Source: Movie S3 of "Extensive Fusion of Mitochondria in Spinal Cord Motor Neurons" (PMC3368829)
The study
The authors culture spinal cord neurons from E14 rat embryos and infect them with a lentivirus encoding mitoKaede, a photoconvertible protein targeted to the mitochondrial matrix. Brief 405 nm illumination of a small area turns its fluorescence from green to red, marking a subset of mitochondria that is then followed live.

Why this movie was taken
It is one of the time-lapse series of single neurites after local photoconversion (a circle about 30 µm wide, at least 200 µm from a cell body). Left panel, red channel (photoconverted mitoKaede); middle, green channel (unconverted mitoKaede); right, merge. No drug treatment is mentioned. Widefield fluorescence. Axon and dendrite could not be told apart in living cultures, and the direction of the cell body is not stated. The printed clock runs from 00:40:19 to 01:09:20 (apparently h:min:s), about 30 s per frame; the text gives 10 s acquisition, and the clock's zero point is not stated. Scale bar 10 µm.

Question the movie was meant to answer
How do red- and green-labelled mitochondria in a neurite behave over about half an hour, and do their labels stay separate or mix?

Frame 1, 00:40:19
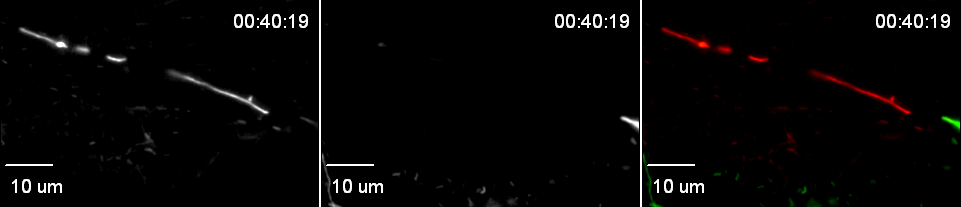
This neurite houses mitochondria whose matrix carries mitoKaede. Mitochondria in neurites generally travel on microtubules, by kinesin outward and dynein back, or stay docked where ATP and calcium buffering are needed. They also fuse and divide. Fusion of both membranes, by mitofusins and then OPA1, lets matrix proteins mix, so converted and unconverted mitoKaede in one organelle would report content exchange, whereas mere passing or touching would leave the labels separate.

At this point the two populations are largely segregated. Converted mitochondria lie in line along roughly 55 µm of neurite, as elongated profiles and a short one about 4 µm long, with dark gaps between them. The span exceeds the 30 µm conversion circle, so some have probably already moved, though the clock's zero is unknown. The longest profile, over 20 µm, may be one tubule or several overlapping end to end, which widefield cannot separate.

A strongly unconverted mitochondrion sits just beyond the converted stretch, apparently in the same neurite, and is a candidate partner. Its faint converted signal, and the faint unconverted spot at the brightest converted mitochondrion, could mean earlier mixing, incomplete conversion or channel bleed-through. Unconverted mitochondria elsewhere probably belong to other processes. Transport direction cannot be called anterograde or retrograde here.

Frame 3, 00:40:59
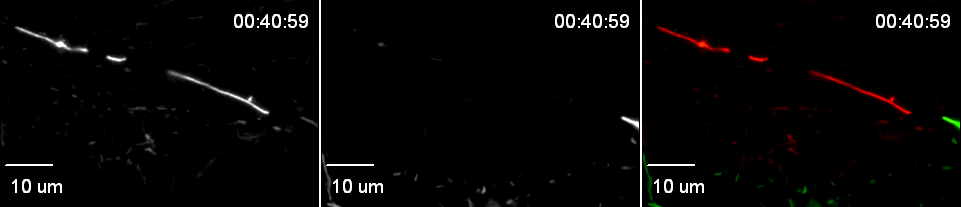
The neurite is carrying a small, dim unconverted mitochondrion inward along the line of converted ones. It starts just beyond the outermost converted tubule, reaches its tip by 00:40:39, and by 00:40:59 lies beside its shaft, about 6 µm in 40 s. The second step is roughly twice the first. This directed run, averaging about 0.15 µm/s, suggests microtubule motors rather than diffusion, though kinesin and dynein cannot be told apart here. The labels remain visibly separate: so far this is passage alongside, not evidence of fusion.

Converted mitochondria are not all docked either. The small profile beside the bright swelling loses about 15% of its converted signal as the gap toward the swelling fills in, already at 00:40:39, so a small converted mitochondrion that overlapped it has probably set off toward the swelling. Stretching of one organelle or contact with the neighbour could look similar, and with both converted, mixing could not be seen. The tubule's free tip advances about 1 µm outward, perhaps a motor pulling one end of an anchored organelle. The short and longest converted profiles and the strongly unconverted candidate stay put, apparently docked.

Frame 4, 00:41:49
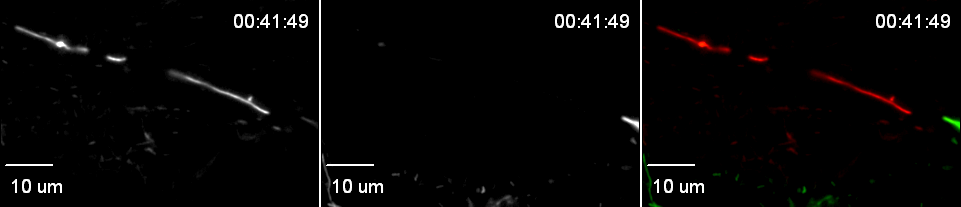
The neurite holds its long, short and brightest converted mitochondria almost stationary over these 50 s, and the longest still ends about 6–7 µm short of the strongly unconverted mitochondrion, which has not moved either. Neither has reached the other, so this pair has had no chance to fuse. Such stability fits docking, perhaps by syntaphilin-like anchors known from axons, though the anchor is not visible here. The short spur near the end of the longest profile also stays put; it could be a side branch or a small mitochondrion pressed against it.

The dim unconverted mitochondrion has stalled beside the outer converted shaft. It advances only about 0.7 µm in 50 s after its 6 µm run, and it looks fainter but keeps its compact form, so it has neither left nor visibly shared its label. The small moving converted material has largely cleared the gap and now extends the inner flank of the bright swelling, in line with a small converted mitochondrion having moved there. Transport is thus still under way among the docked organelles.

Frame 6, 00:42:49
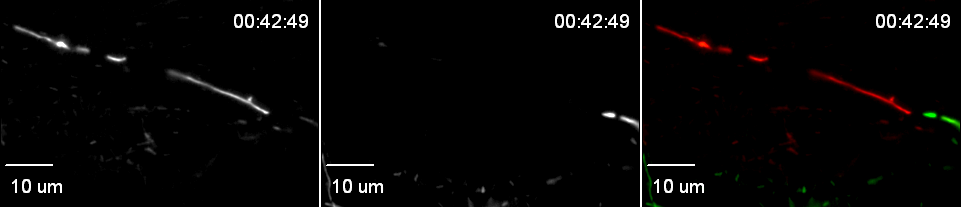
The neurite has brought a strongly unconverted mitochondrion, about 3 µm long, into the gap facing the longest converted profile. It was not separately visible at 00:42:19; by 00:42:49 its leading end lies about 4 µm beyond the docked unconverted mitochondrion, a net advance of at least roughly 0.13 µm/s, consistent with motor-driven transport.

It most likely slid past that docked neighbour, whose tip has hardly moved and whose thickened part has slimmed, as if two overlapping organelles had separated. Fission of one organelle could also give this picture. Against it, the faint converted signal remains at the docked mitochondrion but is not evident in the newcomer, which would be unexpected if they had shared one matrix. That contrast also makes channel bleed-through a less likely source of the faint signal.

About 2–2.5 µm still separates the newcomer from the converted tip, so no fusion has occurred between them. At the other end of the line, the small, dim unconverted mitochondrion has resumed its run, about 3.5 µm in the last 30 s, and now lies beside the bright converted swelling. The two unconverted mitochondria travel in opposite directions, so transport in this neurite is bidirectional.

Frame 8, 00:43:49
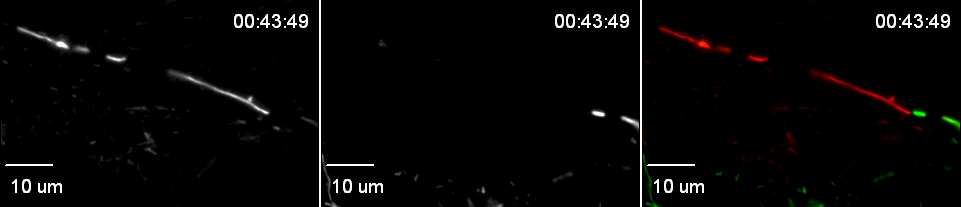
The neurite has resumed transport of the travelling unconverted mitochondrion, bringing it almost end to end with the longest converted profile. The mitochondrion paused until 00:43:19, then moved about 2 µm by 00:43:49, averaging at least 0.07 µm/s. Such stop-and-go motion is typical of motor-driven mitochondria in neurites, where motors may detach, oppose each other or be held by a transient anchor; the cause of this pause is not visible. The converted tip did not move, so the newcomer closed the gap alone, and its separation from the docked unconverted neighbour grew to about 3.5 µm.

The newcomer keeps its length of about 3 µm, but its tapered leading end has become blunter, possibly from changed pulling or a slight rotation. Roughly half a micrometre remains, near the widefield limit, so the membranes may be touching. Neither shows a clear gain of the other's label: this is apposition, a precondition for fusion, not evidence of matrix mixing.

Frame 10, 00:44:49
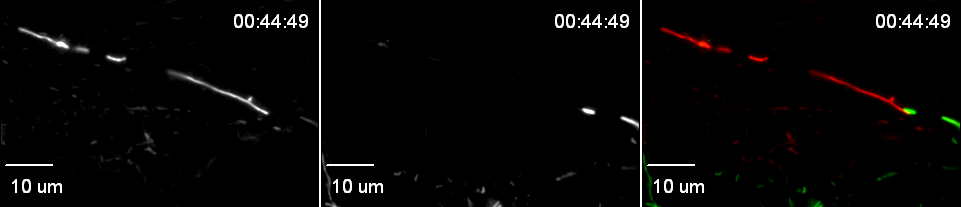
The neurite first lets the travelling unconverted mitochondrion slip back, then drives it past the end of the longest converted profile. By 00:44:19 it has retreated roughly 0.4 µm, a small step that suggests the earlier close approach had not become a firm tether. It then advances about 2.5 µm by 00:44:49, at least 0.08 µm/s. Such back-and-forth probably reflects competing or re-engaging motors. The converted tip and the docked unconverted neighbour hold still, so the traveller alone changes their spacing.

Its leading end now overlaps the last micrometre or so of the converted profile, slightly to one side of the tip. Both labels coincide only in this overlap, while its trailing part shows no clear converted signal and its length and brightness persist. A fully fused matrix would be expected to mix within seconds to a minute, so sliding alongside is the better reading. A narrow or just-opened fusion pore cannot be excluded; the test is whether the labels spread or separate again.

The small, dim unconverted mitochondrion, which merged visually with the bright converted swelling at 00:43:49, emerges as a separate spot on its inner flank. It too has most likely passed without detectable exchange.

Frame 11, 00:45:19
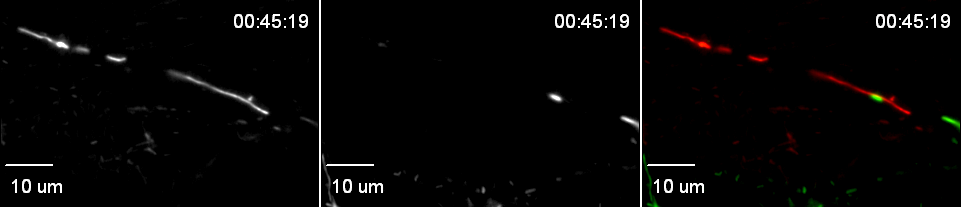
The neurite is now carrying the unconverted mitochondrion rapidly along the converted one. Since 00:44:49 it has moved about 7.4 µm, averaging 0.25 µm/s, roughly three times its previous step and the fastest run so far. It has cleared the tip and the small spur and lies over the converted shaft, about 7 µm in. A long run in one direction after stalling and slipping back suggests that one motor set has won out or re-engaged, though which motor is not visible.

The converted profile keeps its tip, spur and position, so it neither blocked nor was dragged by its neighbour. The traveller remains about 3 µm long and strongly unconverted, leaving no obvious unconverted signal at the tip it overlapped. This settles the earlier question in favour of sliding past, not lasting fusion with full matrix mixing. A brief, small exchange remains possible, because the converted shaft beneath hides any slight gain of converted label by the traveller.

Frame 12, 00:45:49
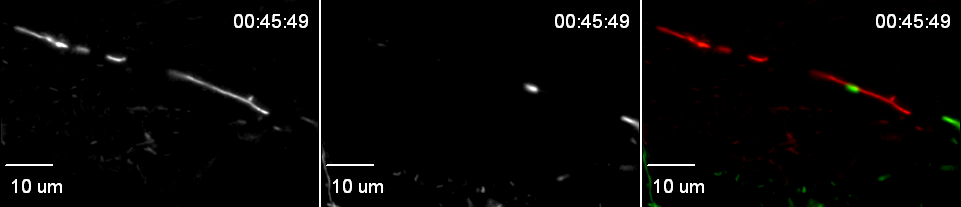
The neurite keeps driving the unconverted mitochondrion along the long converted one in the same direction. It advances about 5.4 µm in 30 s, about 0.18 µm/s, a little slower than in the last interval but without reversal. Two consecutive long steps suggest sustained transport on the microtubules by one dominant motor set; a short pause between frames could have lowered the average. The traveller is now about 13 µm in from the converted tip, past the middle of that profile, which stays put and evidently leaves room for passage.

The traveller remains compact and bright, and no unconverted signal spreads through the shaft it has crossed. This strengthens the case for sliding past without full matrix mixing. Its leading end looks slightly dimmer and broader, perhaps from tilt or defocus.

Farther along, extra converted material leaves the inner flank of the bright swelling and appears about 3 µm away on its shaft side, thickening the shaft there. The organelle beneath keeps its course, and its tip shifts outward by less than 1 µm, so a small converted mitochondrion has most likely slid along it; local reshaping by a motor is possible. With both converted, fusion between these two could not be seen.

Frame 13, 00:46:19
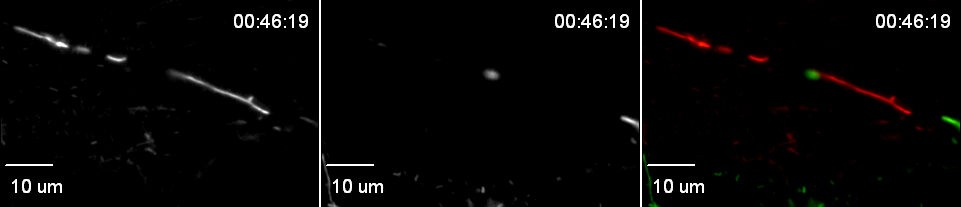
The neurite carries the unconverted mitochondrion to the inner end of the long converted profile. It moves about 8.8 µm in 30 s, averaging 0.29 µm/s, the fastest interval yet. The slower previous step was therefore not the start of a stall. It has covered nearly 22 µm in 90 s with no visible reversal, which fits sustained motor transport on microtubules. The converted profile and the shorter ones ahead stay docked.

The traveller now looks dimmer, broader and rounder. Fusion could dilute its unconverted mitoKaede, but that label should then spread into the converted tubule, and the shaft behind shows none. Defocus is more likely, because the converted profile is also blurred at this end, as it was before the traveller arrived, so the neurite probably changes depth here. Partial rounding of the organelle remains possible.

The traveller still overlaps the faint converted end. Once it enters the roughly 8 µm gap ahead, any converted label it has gained should be easier to see.

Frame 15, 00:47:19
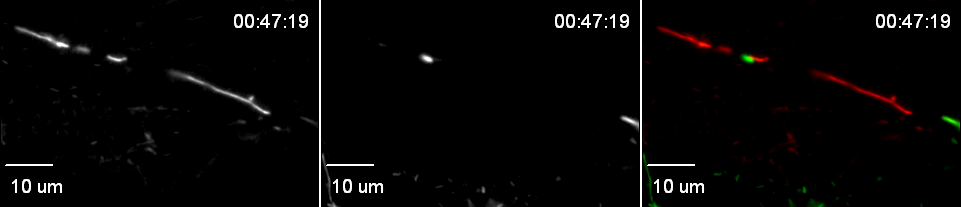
The neurite carries the unconverted mitochondrion across the open gap and onto the short converted one, about 14 µm in 60 s. Its speed stays near 0.24 µm/s in both halves of the interval, and it has now gone roughly 36 µm in 150 s without a visible reversal, as expected if one motor set remains dominant.

At 00:46:43 it sits alone in the gap, and no converted signal travels with it. The long converted profile retains no visible unconverted label, so their long passage caused no detectable matrix exchange. By 00:47:19 the traveller is bright, compact and elongated again, which supports defocus, not dilution, as the cause of its earlier dimming and rounding.

It now overlaps the far end of the docked short converted mitochondrion. A new faint unconverted tail, about 2 µm long, lies along that organelle. This could be the traveller's own thin trailing end or newly transferred label; whether it leaves with the traveller should distinguish them.

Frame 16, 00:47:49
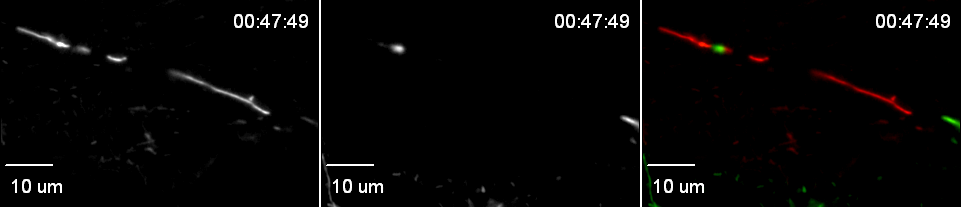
The neurite drives the unconverted mitochondrion off the short converted one and on to the small, dim converted profile beside the brightest one. It covers about 6.5 µm in 30 s, roughly 0.21 µm/s, so the directed run now totals about 42 µm in 180 s with no visible reversal, still consistent with one dominant motor set.

The short converted mitochondrion remains docked, and the faint unconverted tail over it has gone. No comparable tail trails the traveller, which may have drawn in a thin end. The barely detectable unconverted trace left at that site is no brighter than the one this organelle has shown since the movie began, so it reflects bleed-through or incomplete conversion. There is no sign that the passage transferred label.

The traveller's leading end now nearly meets the stationary faint unconverted spot at the brightest converted mitochondrion. The spot was there before contact, so their apparent bridge is not evidence of fusion. The traveller is slightly dimmer again, probably from defocus. The small converted profile beneath it keeps its converted brightness, which means that the traveller brings no measurable converted label and that its own strong unconverted signal hardly leaks into the converted channel.

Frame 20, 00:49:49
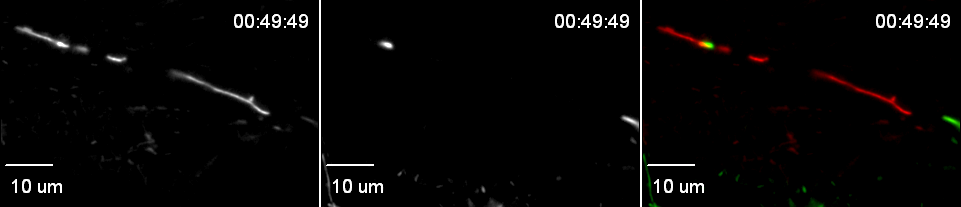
The neurite halts the travelling unconverted mitochondrion for about 90 s, then pulls it onto the swelling of the brightest converted mitochondrion. Until 00:49:19 it barely moves beyond a slight drawing-out of its leading end; by 00:49:49 its whole body has advanced about 2 µm, averaging at least 0.07 µm/s. This ends the fast run but not its direction. The motors may have detached or met a transient anchor, or the converted swelling may have been an obstacle; the frames cannot tell which. Transport in the neurite itself does not stop: during the same pause the small converted body on the shaft moves about 4.7 µm away from the swelling between 00:48:49 and 00:49:19, about 0.16 µm/s, and stops near the shaft's outer tip. It bulges to one side there, so it is most likely a separate mitochondrion sliding along the docked one.

Near-contact neither brightens nor spreads the faint unconverted spot ahead of the traveller, so it has not led to detectable matrix mixing. The small converted profile is now uncovered, still in place and without visible unconverted label.

The traveller is compact and bright again, which argues against dilution. Its front now coincides with the converted swelling and the old faint spot; this is overlap, with fusion unproven until labels spread or separate.

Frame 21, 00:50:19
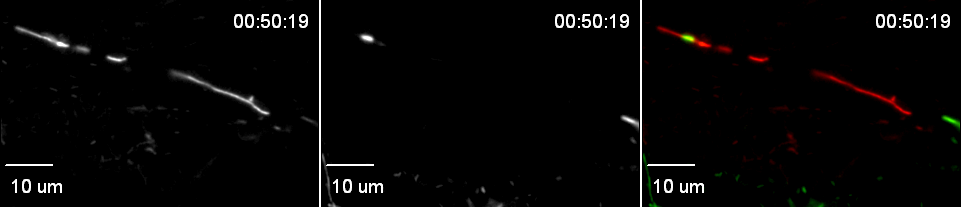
The neurite moves the unconverted mitochondrion past the swelling of the brightest converted one and along its shaft. It advances about 4.3 µm in 30 s, roughly 0.15 µm/s, in the same direction as before. That is slower than the earlier fast run but faster than its last step, so the swelling delayed it at most temporarily, and its motors have probably re-engaged.

The traveller leaves the swelling still compact and strongly unconverted, which favours passage over full matrix mixing there. A dim unconverted streak, about 2–2.5 µm long, remains behind it. Since it lies where the faint spot sat before contact, it is probably that spot uncovered again; a thin trailing end of the traveller or slight label transfer could also contribute. If the streak stays as the traveller leaves, a trailing end becomes unlikely.

The small converted mitochondrion runs the other way at the same time. It leaves the outer tip region and returns about 5 µm toward the swelling, roughly 0.17 µm/s, so the two now overlap on the shaft. This return, not bleed-through from the traveller, explains the thicker converted signal there, because the traveller did not brighten the other converted organelles it covered. Opposite runs on one stretch suggest that both motor sets are active.

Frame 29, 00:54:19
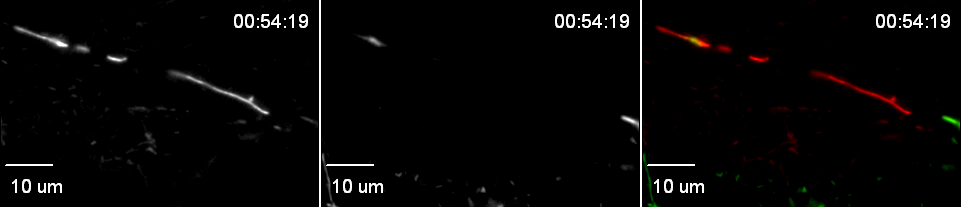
The neurite first holds the travelling unconverted mitochondrion still on the converted shaft, until 00:52:49. It then reverses about 1.5 µm toward the swelling by 00:53:49. Its motors may have detached or been opposed, or the two organelles may have become attached.

The small converted mitochondrion does not wait with it. By 00:50:49 it has run about 7.6 µm, 0.25 µm/s, past the swelling to the small dim profile, which brightens by a fifth until 00:53:13. It then returns through the gap at 00:53:49 and is back beside the traveller by 00:54:19. The long overlap of traveller and shaft therefore goes on without it, and no label moved with it.

Now the unconverted label changes in a new way. A faint wisp on the shaft side becomes a tapering tail, about 2.5–3 µm long by 00:54:19, while the body dims strongly. The docked unconverted mitochondrion stays bright and the converted profile shows no matching blur, so general bleaching or simple defocus is less likely than before. Spread along the docked shaft is the best hint of fusion and matrix mixing so far, probably through a narrow connection because the spread is local. Stretching or tilting of an unfused traveller remains possible, and part of the thinned label may fall below what the display shows. Further spread would favour fusion; recovery of a compact, bright body would argue against extensive mixing.

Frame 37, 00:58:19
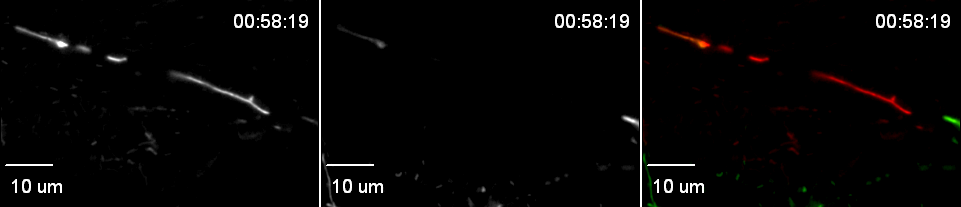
The traveller has most likely fused with the brightest converted mitochondrion, and their matrices are mixing. At 00:54:49 the unconverted tail still covers only part of the shaft. By 00:55:49 it reaches almost to the outer tip, and from 00:56:19 the whole shaft carries both labels. A gradient remains: relative to converted label, the outer shaft has about 40% as much unconverted label as the swelling at 00:56:19 and nearly 70% at 00:58:19, so mixing is still going on.

The compact unconverted body has not recovered. A 3 µm mitochondrion stretched to match its partner along the shaft is much less likely than fusion. The innermost 1–1.5 µm of the swelling lacks clear unconverted label, so a second converted organelle may lie there. The neighbouring converted mitochondria gain none, so exchange is confined to this pair.

The outer tip looks especially rich in converted label at 00:55:49 because the small converted mitochondrion has just run about 7 µm to it. By 00:56:19 it is gone and the cluster's converted signal has fallen by about 5%, so it has probably moved on beyond the tip.

The label front takes about two minutes to run the shaft, slower than expected for a fully open matrix, perhaps because of a narrow junction or internal constrictions. Overlap preceded mixing by about four minutes, so apposition alone did not trigger exchange.

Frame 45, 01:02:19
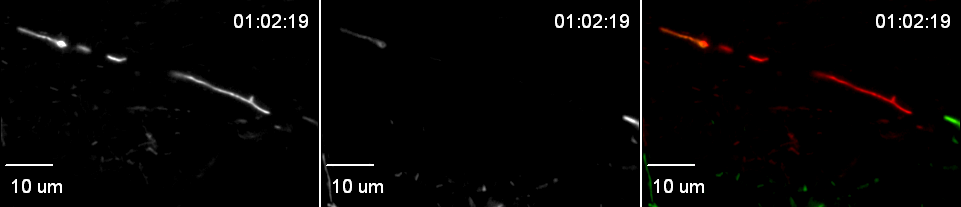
The fused mitochondrion stays docked while its mixing runs to completion. Relative to converted label, the outer shaft carries nearly 70% as much unconverted label as the swelling at 00:58:19, about 75% at 00:59:19, and 80–90% from about 01:00:49, after which the ratio holds. This slow approach to an even, stable distribution is what one continuous matrix with a restriction should show. It strengthens the case for fusion, because an unfused traveller stretched over its partner would be expected to recoil, slide or separate. The innermost micrometre of the swelling still shows almost no unconverted label and remains an exception.

In other cells, some fusions are brief "kiss-and-run" contacts followed by quick separation. Here no compact unconverted body re-emerges and no break appears in the shaft, so this looks like a more lasting, complete fusion, although a division too narrow for widefield would be missed.

A second thin, dim unconverted mitochondrion probably passes meanwhile. It appears at the outer tip at 00:58:19, lies as a streak beside the shaft from 00:58:49, advances slowly to 00:59:49 and is lost near the swelling by 01:00:19. The neighbouring converted mitochondria still gain no visible unconverted label, and the strongly unconverted one beyond them remains docked and separate.

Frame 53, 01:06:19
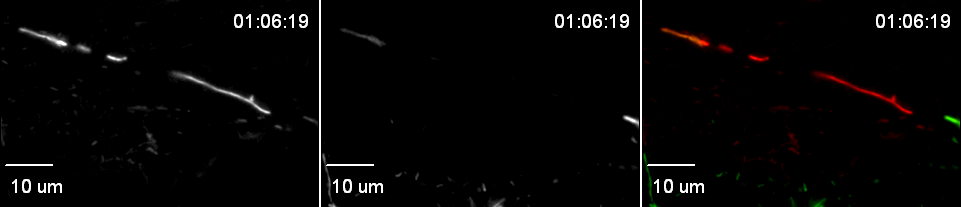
The fused mitochondrion keeps its mixed matrix but reshapes its swollen end. At 01:02:49 mixed label briefly reaches the innermost tip of the swelling, about 1 µm farther than before, and by 01:03:19 it has withdrawn. The swelling is then compact until about 01:04:19, draws out toward the shaft by 01:04:49, partly rounds up by 01:05:50, then becomes a tapered thickening again. This back-and-forth suggests a flexible, anchored organelle under changing motor or cytoskeletal tension, though rotation could contribute.

As the swelling thins, its innermost 1.5–2 µm stands out as mostly converted, beside the mixed body. One continuous matrix should have a similar label ratio throughout, and fission after mixing would leave both pieces mixed. A separate converted mitochondrion that lies against the mixed one and never fused with it is the likely explanation. The brief extension fits it, as the mixed organelle's end would have slid over this neighbour and back, whereas a fixed internal partition should not let label in and out within half a minute. Slight channel misalignment is unlikely, because the two labels match along the shaft.

The shaft still carries both labels evenly, about ten minutes after they spread along it, so the case for fusion stands. The other mitochondria remain docked and unmixed.

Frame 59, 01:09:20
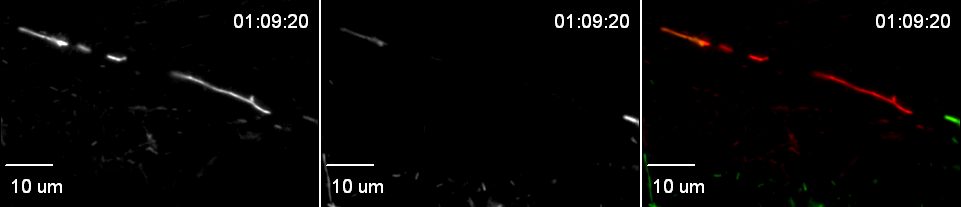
The neurite ends the movie in a steady state: the fused mitochondrion stays docked and keeps both forms of mitoKaede along its shaft, now for about 13 minutes. The swelling changes little, and its innermost tip remains mostly converted. That persistence still favours a separate, unfused converted mitochondrion lying against it. No compact unconverted body has been released, so the fusion looks lasting.

The other converted mitochondria and the docked unconverted one remain unmixed. Elsewhere, on a course that shows it belongs to another process, a small, dim unconverted mitochondrion that sits still at 01:06:19 sets off by 01:06:49. It covers about 15 µm in all, up to 0.18 µm/s between 01:07:49 and 01:08:19, then slows almost to a stop by 01:09:20. Docking there is reversible and the transport machinery in the culture is still active, so the stillness in this neurite more likely reflects docking than general decline.

Overall, the traveller passed several mitochondria without detectable exchange and most likely fused with one. Encounter alone was not sufficient; what permitted that fusion is not visible.

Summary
Mitochondria in this neurite are either docked or moving, probably carried by microtubule motors; fusion would let their matrix proteins mix. The large converted mitochondria lie docked in line throughout. A strongly unconverted mitochondrion about 3 µm long appears at 00:42:49, pauses and slips back at the long converted profile, then from 00:44:49 runs about 42 µm in three minutes, near 0.23 µm/s. It passes the long, short and small converted mitochondria without detectable exchange. It halts near the brightest converted mitochondrion, moves onto its swelling by 00:49:49 and onto its shaft by 00:50:19, and backs up about 1.5 µm by 00:53:49. Its label then dims as a compact body and spreads along the partner, nearing the outer tip by 00:55:49 and evening out by about 01:00:49. The mixed shaft persists to 01:09:20, so the two most likely fused. Two small movers share this stretch. A dim unconverted one passes the same partner by 00:44:49 in the opposite direction without detectable exchange. A converted body shuttles along the bright mitochondrion and its small neighbour, and is last seen at the outer tip at 00:55:49. The motor type and the trigger for fusion are not visible.

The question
Both outcomes occur. Most labels stay separate: the traveller lies on the short converted mitochondrion at 00:47:19, leaving the long one it crossed without visible unconverted label, and the docked unconverted mitochondrion is still unmixed at 01:09:20. One pair mixes: the unconverted label is compact at 00:50:19, tailed and dimmer at 00:54:19, and spread along the converted shaft from about 00:56:19 to the end. The movie answers clearly that most labels stay separate in this neurite, and strongly supports one fusion, although widefield cannot show membrane continuity. It answers the general question only partly: one neurite and one event give no fusion rate, fusion between two converted mitochondria would be invisible, and no subsequent division is seen.

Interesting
1. Contact did not ensure fusion. The traveller passed three docked mitochondria and mixed with a fourth only after about four minutes of overlap. In cultured cortical neurons only about one contact in 14 leads to fusion [PMC4798454], so this is not unusual. Long contact or a competent partner may matter. Confidence is high for the sequence, low for the cause. Many encounters could be scored by contact time, with mitofusins or OPA1 depleted and membrane potential imaged.

2. Mixing was slow. The label front took roughly two minutes to run the shaft, and the gradient took about five more to level. In another movie of the same study, a fused pair looks evenly mixed within about a minute. A narrow junction or internal constrictions could slow matrix diffusion here. I am moderately confident of the times, since the dimmest label may be hidden by the display, and less of the reason. Faster imaging, photobleaching half of the fused organelle and correlative electron microscopy would test this.

3. The innermost 1.5–2 µm of the swelling stayed mostly converted beside the mixed shaft, except at 01:02:49, when mixed label reached into it for one frame. A separate, unfused converted mitochondrion fits better than a fixed partition, because mixed label came and went. Confidence is moderate to low. Super-resolution imaging of outer membrane and matrix, and photobleaching across the boundary, could distinguish these.

